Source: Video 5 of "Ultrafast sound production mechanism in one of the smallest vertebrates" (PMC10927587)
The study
The authors combine sound recording, high-speed video, anatomy and gene expression to find out how males of Danionella cerebrum, a transparent fish about 12 mm long, produce sounds made of short pulses arranged in bursts.

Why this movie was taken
It is one of a set of high-speed films of vocalising fish, with bursts of different pulse rates. Groups of 3 to 4 fish, including at least one male, were in a small tank under infrared light; a hydrophone picked up sounds and triggered the camera. No fluorescent markers are used. After a title card, the top panel shows one vocalising fish from below, cropped, rotated and registered so that the swim bladder stays still; the black corners come from this processing. The bottom panel is a line scan: the pixels along the vertical white line above, plotted over time. The white trace over it is presumably the hydrophone signal (not labelled). The axis is in ms, apparently with 0 as the current moment, so the plot scrolls. Recorded at 5000 frames per second, playback 1:100. No scale bar.

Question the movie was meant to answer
Does the swim bladder move during a burst of sound, and if so, where, and how does this relate in time to the pulses?

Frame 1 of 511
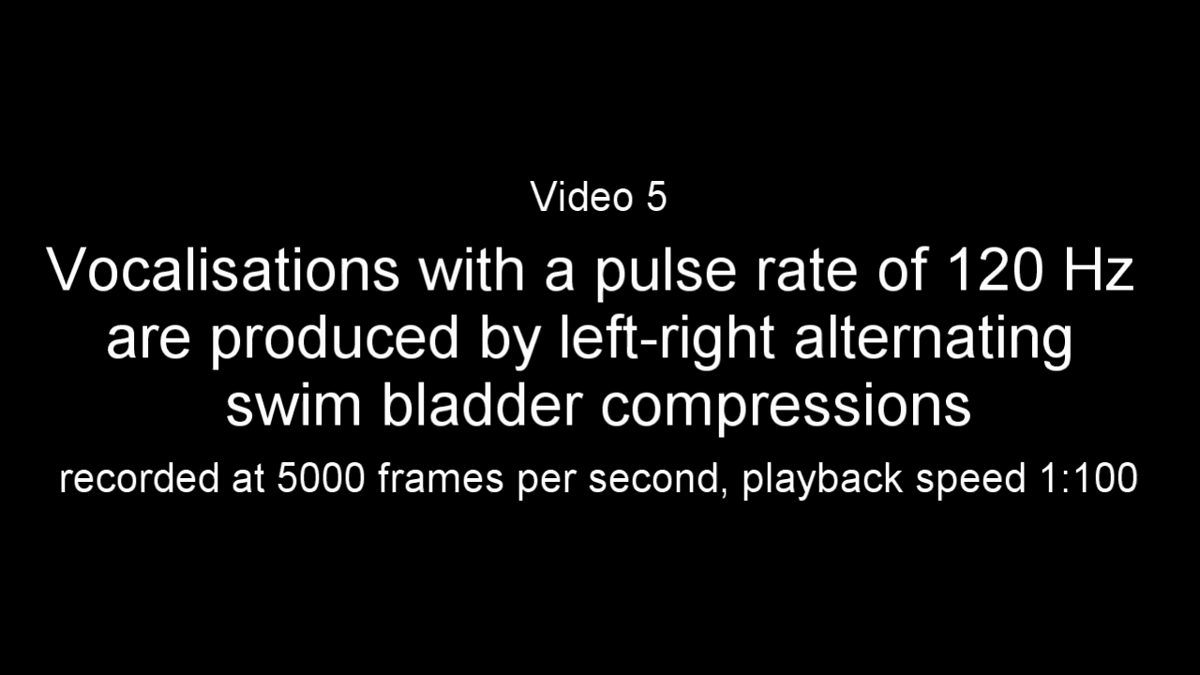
In male *Danionella cerebrum*, the sound source is probably the gas-filled swim bladder together with the skeleton and muscle on each side of it. Gas compresses far more easily than water or tissue, so a quick push on the bladder wall changes its volume and radiates a pressure pulse. In many other fishes, fast sonic muscles drive the bladder directly, one contraction per sound cycle. Anatomical work on *Danionella* instead describes a paired male apparatus: on each side a large drumming muscle inserts on an enlarged fifth rib and caps a large conical cartilage, which is thought to work like a drumstick on the anterior bladder chamber [PMC8460714].

The film tests whether the bladder wall moves with each pulse, and on which side. The title card gives the authors' reading: at 120 Hz, left and right compressions alternate. Pulses would then come about 8.3 ms apart, or roughly 42 camera frames, while each side would act only every 16.7 ms, at 60 Hz. Alternation would thus double the pulse rate without either muscle having to contract faster. Neither pattern can be assumed: paired sonic muscles alternate in sea robins but contract together in piranhas and midshipman [PMC8126449]. If both sides fired together here, both walls should indent at every pulse.

No fish is visible yet, so the state of the bladder and any vocalising are still unknown, and the card's statement remains a claim to check against the line scan.

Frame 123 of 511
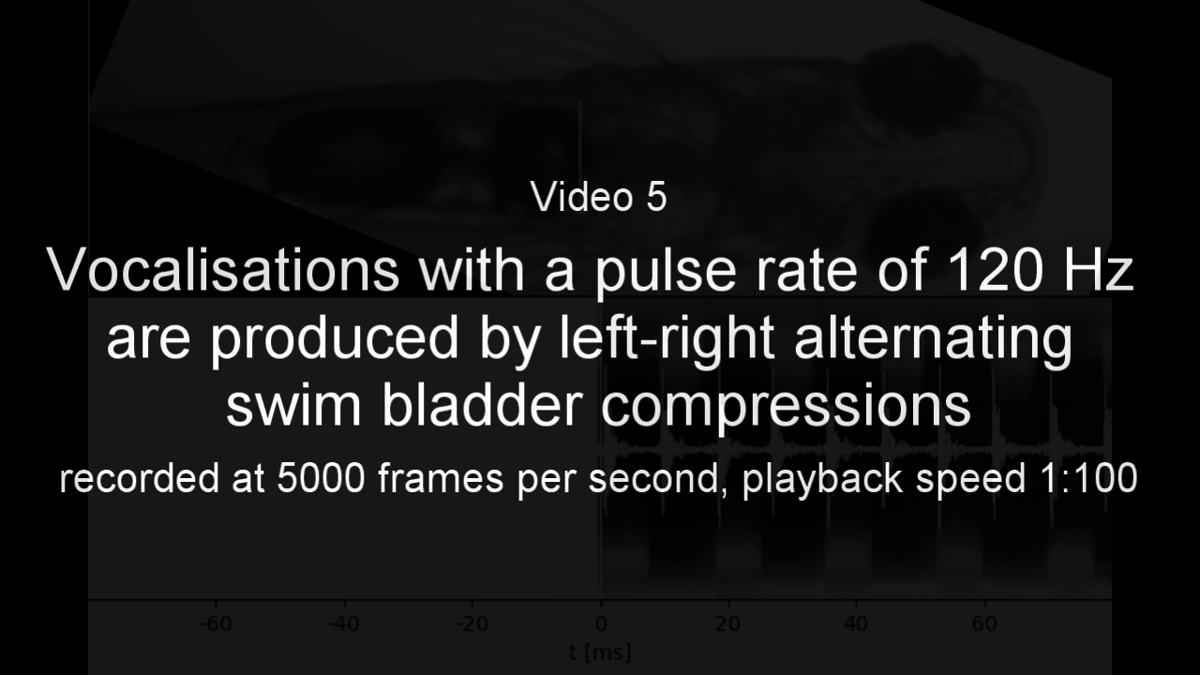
The male is already calling steadily when the recording begins, so the apparatus is probably in the middle of a burst. As the film fades in beneath the title, the head and both eyes are visible, with the dark swim bladder region behind them in the trunk. The time plot already contains the next 80 ms or so: sharp sound pulses come about every 8.5 to 9 ms, close to the stated 120 Hz.

Along one flank, the bladder edge or the tissue beside it switches abruptly between two states, returning to the same state about every 17 to 18 ms, at every second pulse. That is the half-rate expected if each side drives alternate pulses, and it argues against both muscles contracting at every pulse. The opposite flank is too faint under the lettering to confirm the complementary half. Nor can I yet tell which state is compression, so alternation is supported but not proven.

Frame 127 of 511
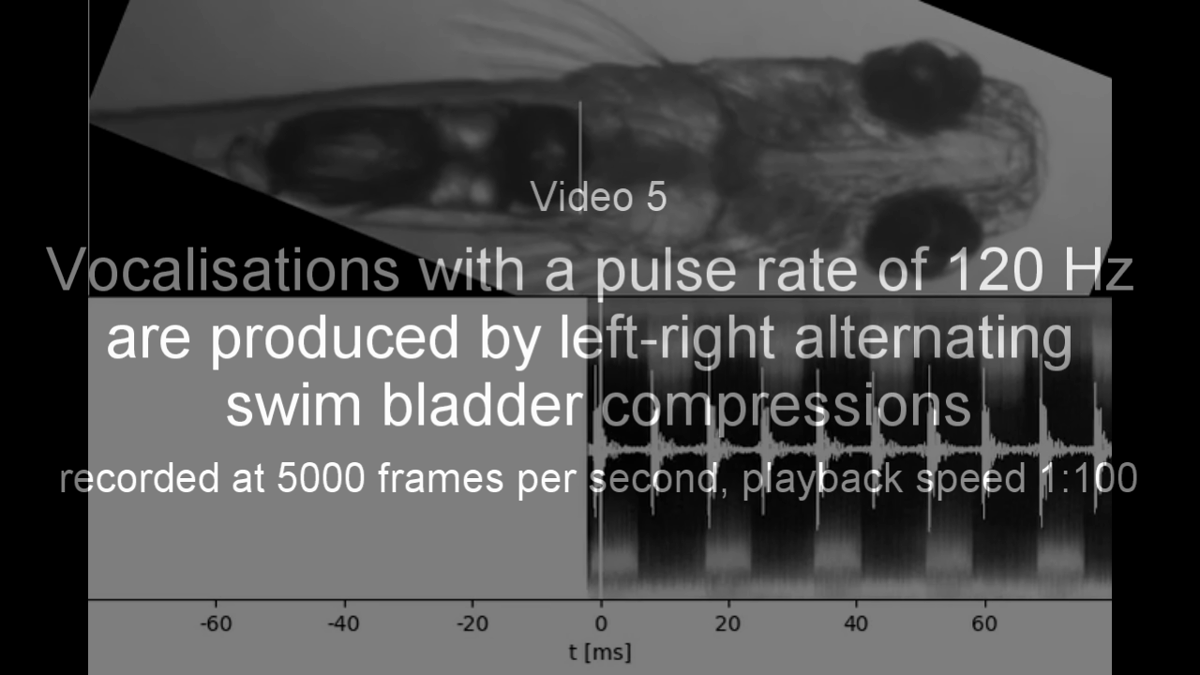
The male emits one pulse over this interval, about 1.6 ms of real time: a sound spike crosses the present moment while one flank is already in its bright state. The body shape barely changes. The scan line crosses the front of the anterior swim bladder chamber, where gas bends light away and looks dark. A brightening edge therefore probably means the dark bladder outline has been pushed inward, although a rib or cartilage moving across it could look similar.

The opposite flank, now clearer in the plot, brightens mainly around the intervening pulses, which strengthens the case for alternation. On the better-resolved side, each shift begins within about 1 ms of a pulse, lasts roughly 7 ms, then ends 1–2 ms before the next pulse, with no comparable spike. If bright is the compressed state, the inward strike makes the sound and the release is nearly silent. The muscle behind each strike cannot be seen here.

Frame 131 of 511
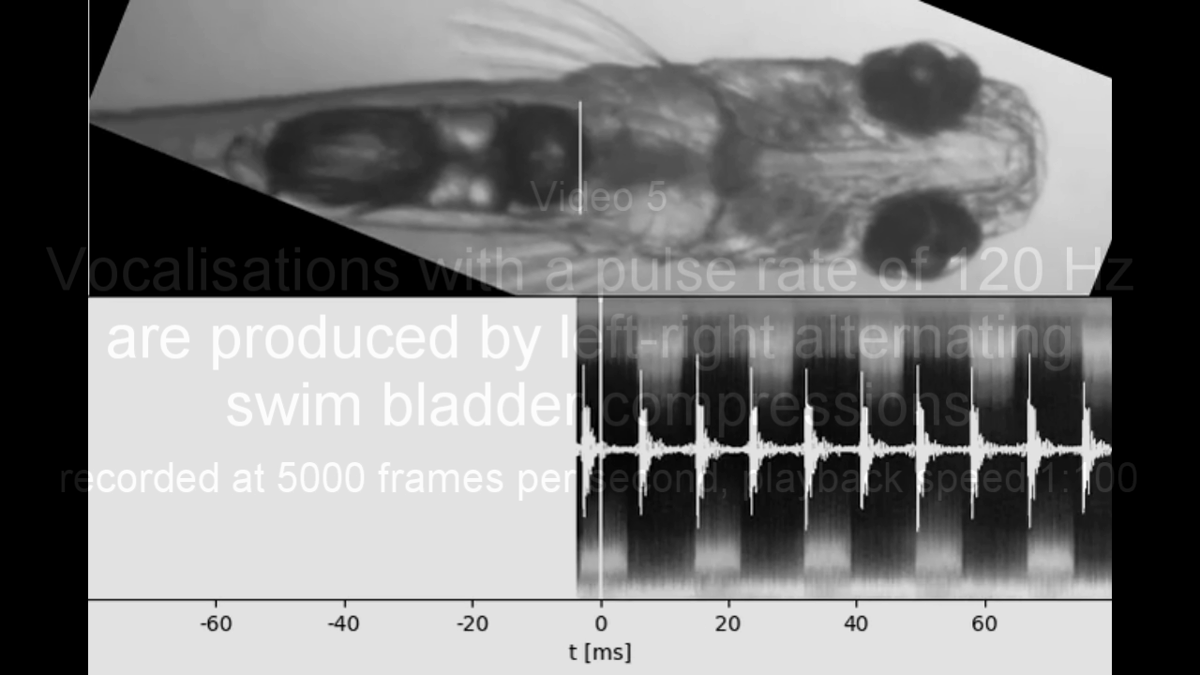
The male has just fired one strike and is now holding it: the struck flank stays in its bright state as the pulse falls about 2.5 ms into the past and its brief ringing dies away. No new pulse occurs. The sound therefore follows the sudden displacement rather than the several milliseconds for which it is maintained.

With the lettering mostly gone, the complementary half is clear in the line scan. The opposite flank shifts at about 6, 23, 41 and 58 ms, each time with an intervening pulse. This confirms regular alternation in this stretch, although inward compression is still inferred from brightness. Each shift lasts about 7 ms, leaving only 1 to 2 ms when neither side is displaced. One side thus lets go just before the other strikes, probably paced by alternating motor commands to the two muscles. The abrupt onset suggests that elastic energy stored in rib or cartilage speeds the strike, but neither part is resolved.

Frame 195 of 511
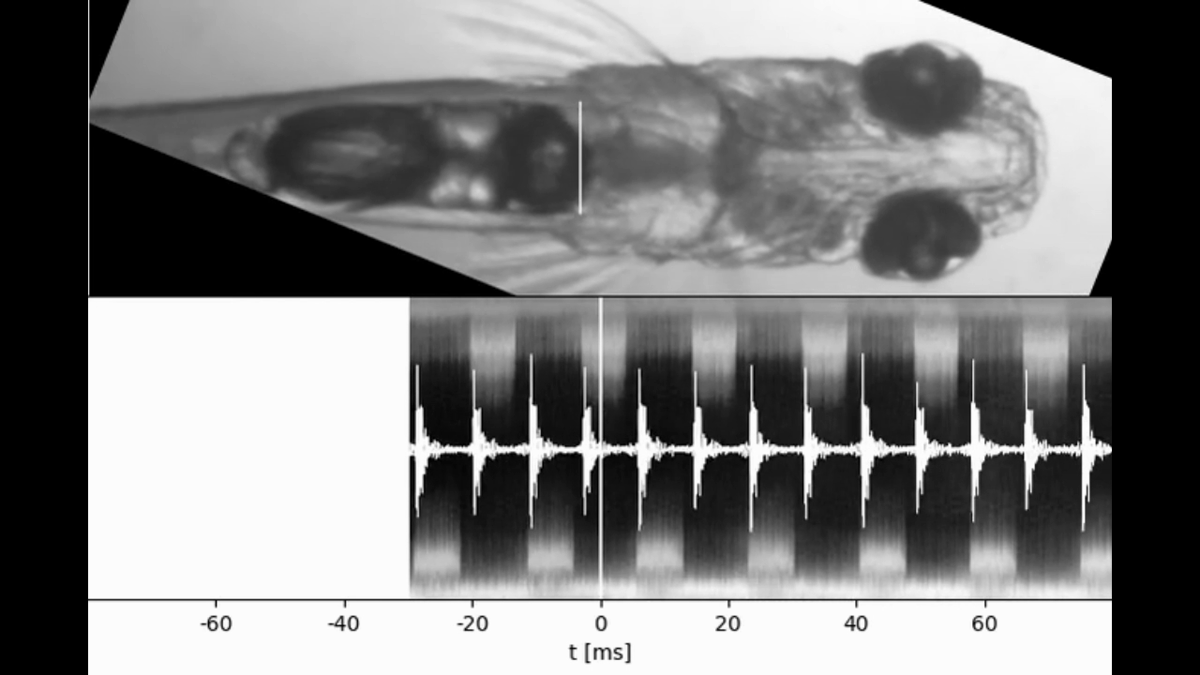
The male completes three more strikes in about 26 ms, alternating flank to flank without a missed or doubled beat. The intervals remain near 8.7 ms, or about 115 Hz, so each side works at only about 57 Hz. Such steady alternation probably reflects a central motor rhythm, though nerve and muscle activity are unseen.

The fish image now supports inward displacement: the anterior chamber loses its dark front corner on the flank just struck, and that corner was intact while the other side was held. The opposite edge stays near its resting position, which looks like one-sided indentation of the bladder rather than sideways rocking of the trunk.

The flank about to strike is not idle, however. During the last 5 ms or so before its hit, tissue beside the chamber on that side shifts steadily, clearest as a dark structure moving toward the head on the flank that is not held now. The bladder corner itself stays almost unchanged until the hit. Slow preparation followed by a sudden indentation is what loading an elastic or latched striker would look like. The structure is probably rib, muscle or both, but it cannot be identified here.

The two sides are not identical. The flank now struck clears farther inward, yet its pulses look slightly weaker. Unequal strikes are possible, but body tilt, scan-line placement or hydrophone direction could also explain this.

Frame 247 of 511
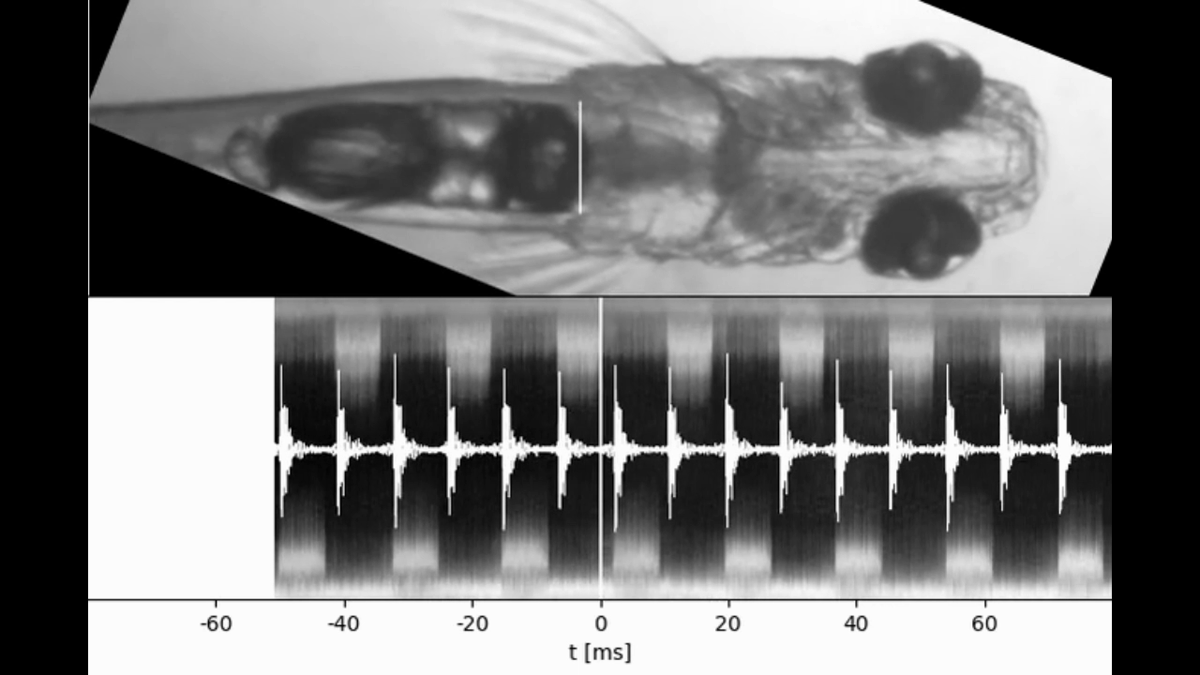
The male completes two more strikes in about 21 ms, one per flank, and is now caught in the act of letting go. The flank that fired about 6.5 ms ago is releasing, its dark front corner partly filled back in, while the other corner is fully dark and due to be struck in about 2 ms. The bladder outline is thus restored before the other side hits, as expected of an elastic gas-filled wall that rebounds once the push ends.

The flank struck earlier in this interval hints at how the hold works. The dark structure beside the chamber stayed forward for the whole hold and slid back as the bladder edge returned. Hold and release therefore probably follow the push itself, perhaps as the muscle shortens and then relaxes, rather than a delay in the gas.

The releases again carry no comparable sound spike, although in the line scan they look nearly as abrupt as the strikes. Visible edge speed alone may therefore not explain the loudness. Probably the inward hit is an impact faster than the 0.2 ms sampling, while the return is gentler. Spacing and alternation are unchanged, so the rhythm shows no sign of fatigue here.

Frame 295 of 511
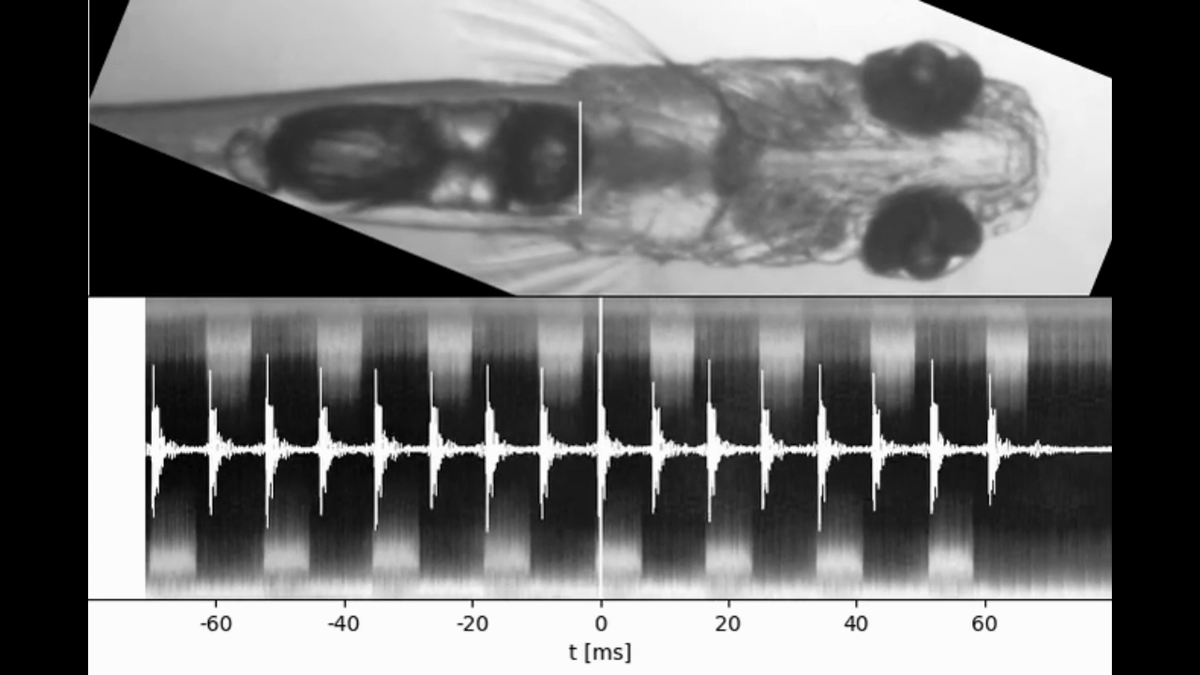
The male delivers one strike on each flank over about 20 ms and is now starting a third, its sound spike at the present moment. The record ahead also shows how the burst ends: the two sides keep alternating through one last pulse in about 61 ms, and then both bladder edges stay at rest and the sound trace goes flat.

The last strike is informative because no opposite strike follows it. That flank still lets go after 6–7 ms, as in earlier cycles, so the next strike on the other side is not needed to push the wall back. Each side probably releases as its own muscle relaxes. A faint ripple near this final release suggests that letting go is not wholly silent, only much weaker than the hit.

The final pulse is about as strong as that flank's earlier ones. Such an abrupt stop, without fading, suggests that the motor command switches off rather than the muscles tiring, though neither is visible.

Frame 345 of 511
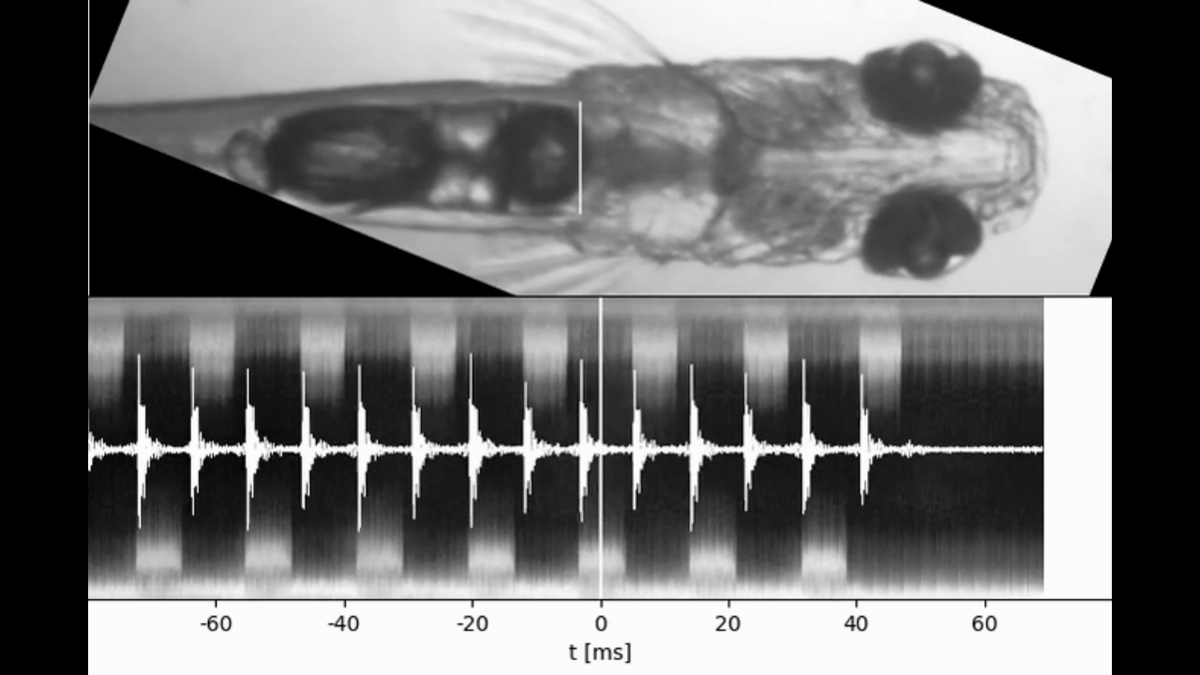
The male completes the strike that was starting, fires once on the opposite flank, then returns to the first flank, all in about 20 ms. That last strike is now about 3 ms old and still held: its side of the anterior chamber has lost the dark front corner while the other corner stays dark.

The slight inequality between the sides repeats cycle after cycle, with deeper downward sound peaks for this flank. That suggests a stable left–right difference in striking or in sound detection rather than tiring. The rear chamber and the waist between chambers keep their outline, so the visible deformation stays local to the front chamber, where the push is probably applied.

The record now runs about 28 ms beyond the final pulse, and three expected beats are missing on flanks that stay at rest. This looks like a real end to the burst, not a skipped strike. Fine striping continues there, so it is probably lighting flicker rather than bladder vibration.

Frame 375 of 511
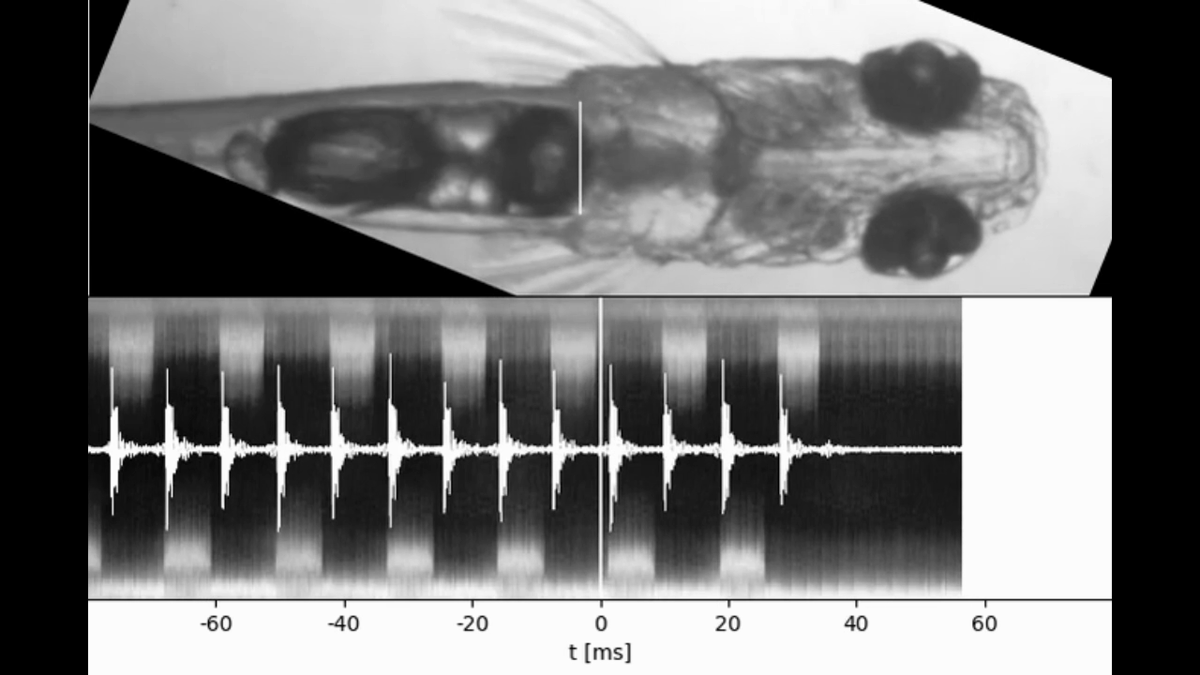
The male lets go of the held strike, hits once on the opposite flank, and has just released that one too, all within about 12.5 ms. He is now in the short rest between strikes: both front corners of the anterior chamber are dark again, and the first flank is due to fire in about 1.5 ms. The rhythm and alternation are unchanged.

This cycle shows what alternation may buy him. Each flank stays displaced for about 7 ms, nearly the whole 8.7 ms between pulses. One side working alone at this rate, with the same hold, would have under 2 ms to relax and reload. By taking turns, each side gets about 10 ms between release and its next strike. The first flank spends roughly the first 4 ms of that time still. The structure beside the chamber then creeps forward for about 6 ms, starting while the opposite side is still holding its strike, so preparation on one side overlaps the hold on the other. With a preparation that long, a single side could not keep this pulse rate. That the creep is muscle reloading the rib and cartilage is inferred, since neither is resolved.

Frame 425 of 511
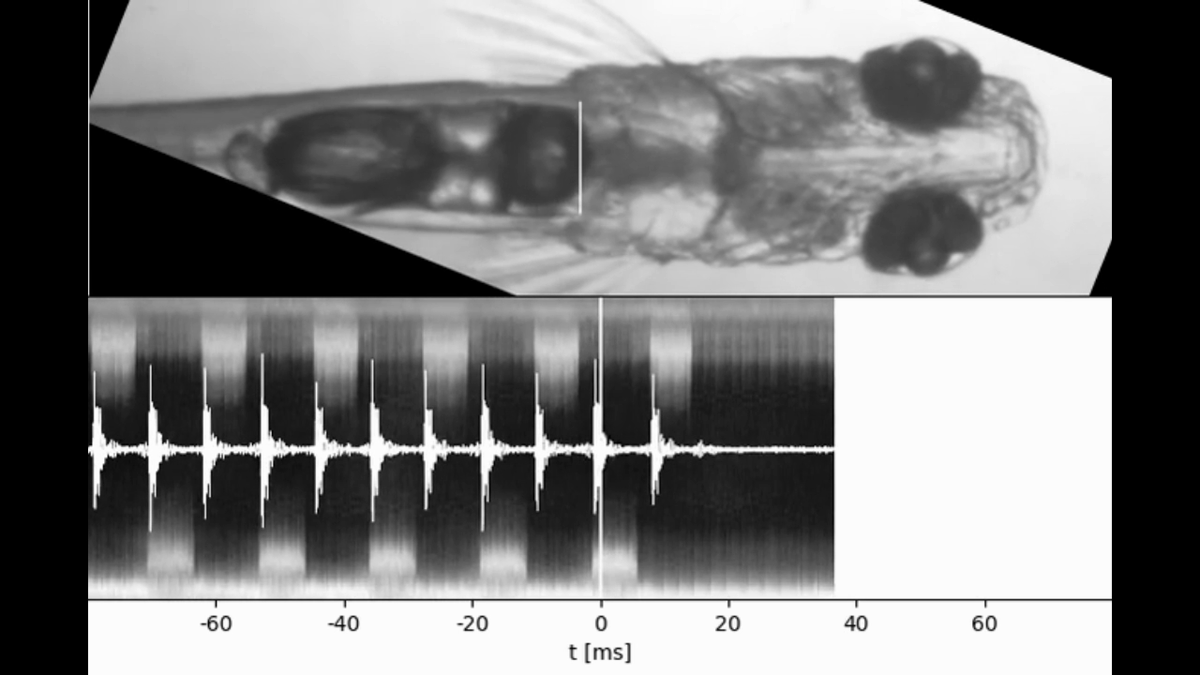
The male strikes three more times in about 20 ms: the louder flank, the opposite one, then the louder flank again. That third strike is about 1 ms old and still held, and only one strike remains in the record.

The beat is slightly uneven. The gap after a louder-flank strike is about 8.4 ms, and the gap after an opposite-flank strike about 8.9 ms. A rhythm generator with left and right halves that are not perfectly balanced could produce this, as could a side difference in muscle or skeletal delay. The last gap breaks the pattern: the final strike comes roughly 0.6 ms later than its flank's usual timing, so the rhythm may loosen slightly just before it stops.

The faint ripple is not peculiar to the end. When the opposite flank lets go in this interval, the sound trace swells about 1.4 ms later, just before the louder flank hits, and the ripple after the final release has the same delay. Letting go therefore probably makes a weak sound, whereas each strike sounds within about 0.5 ms of edge movement. The longer lag points to slower settling of the bladder or skeleton rather than a second impact.

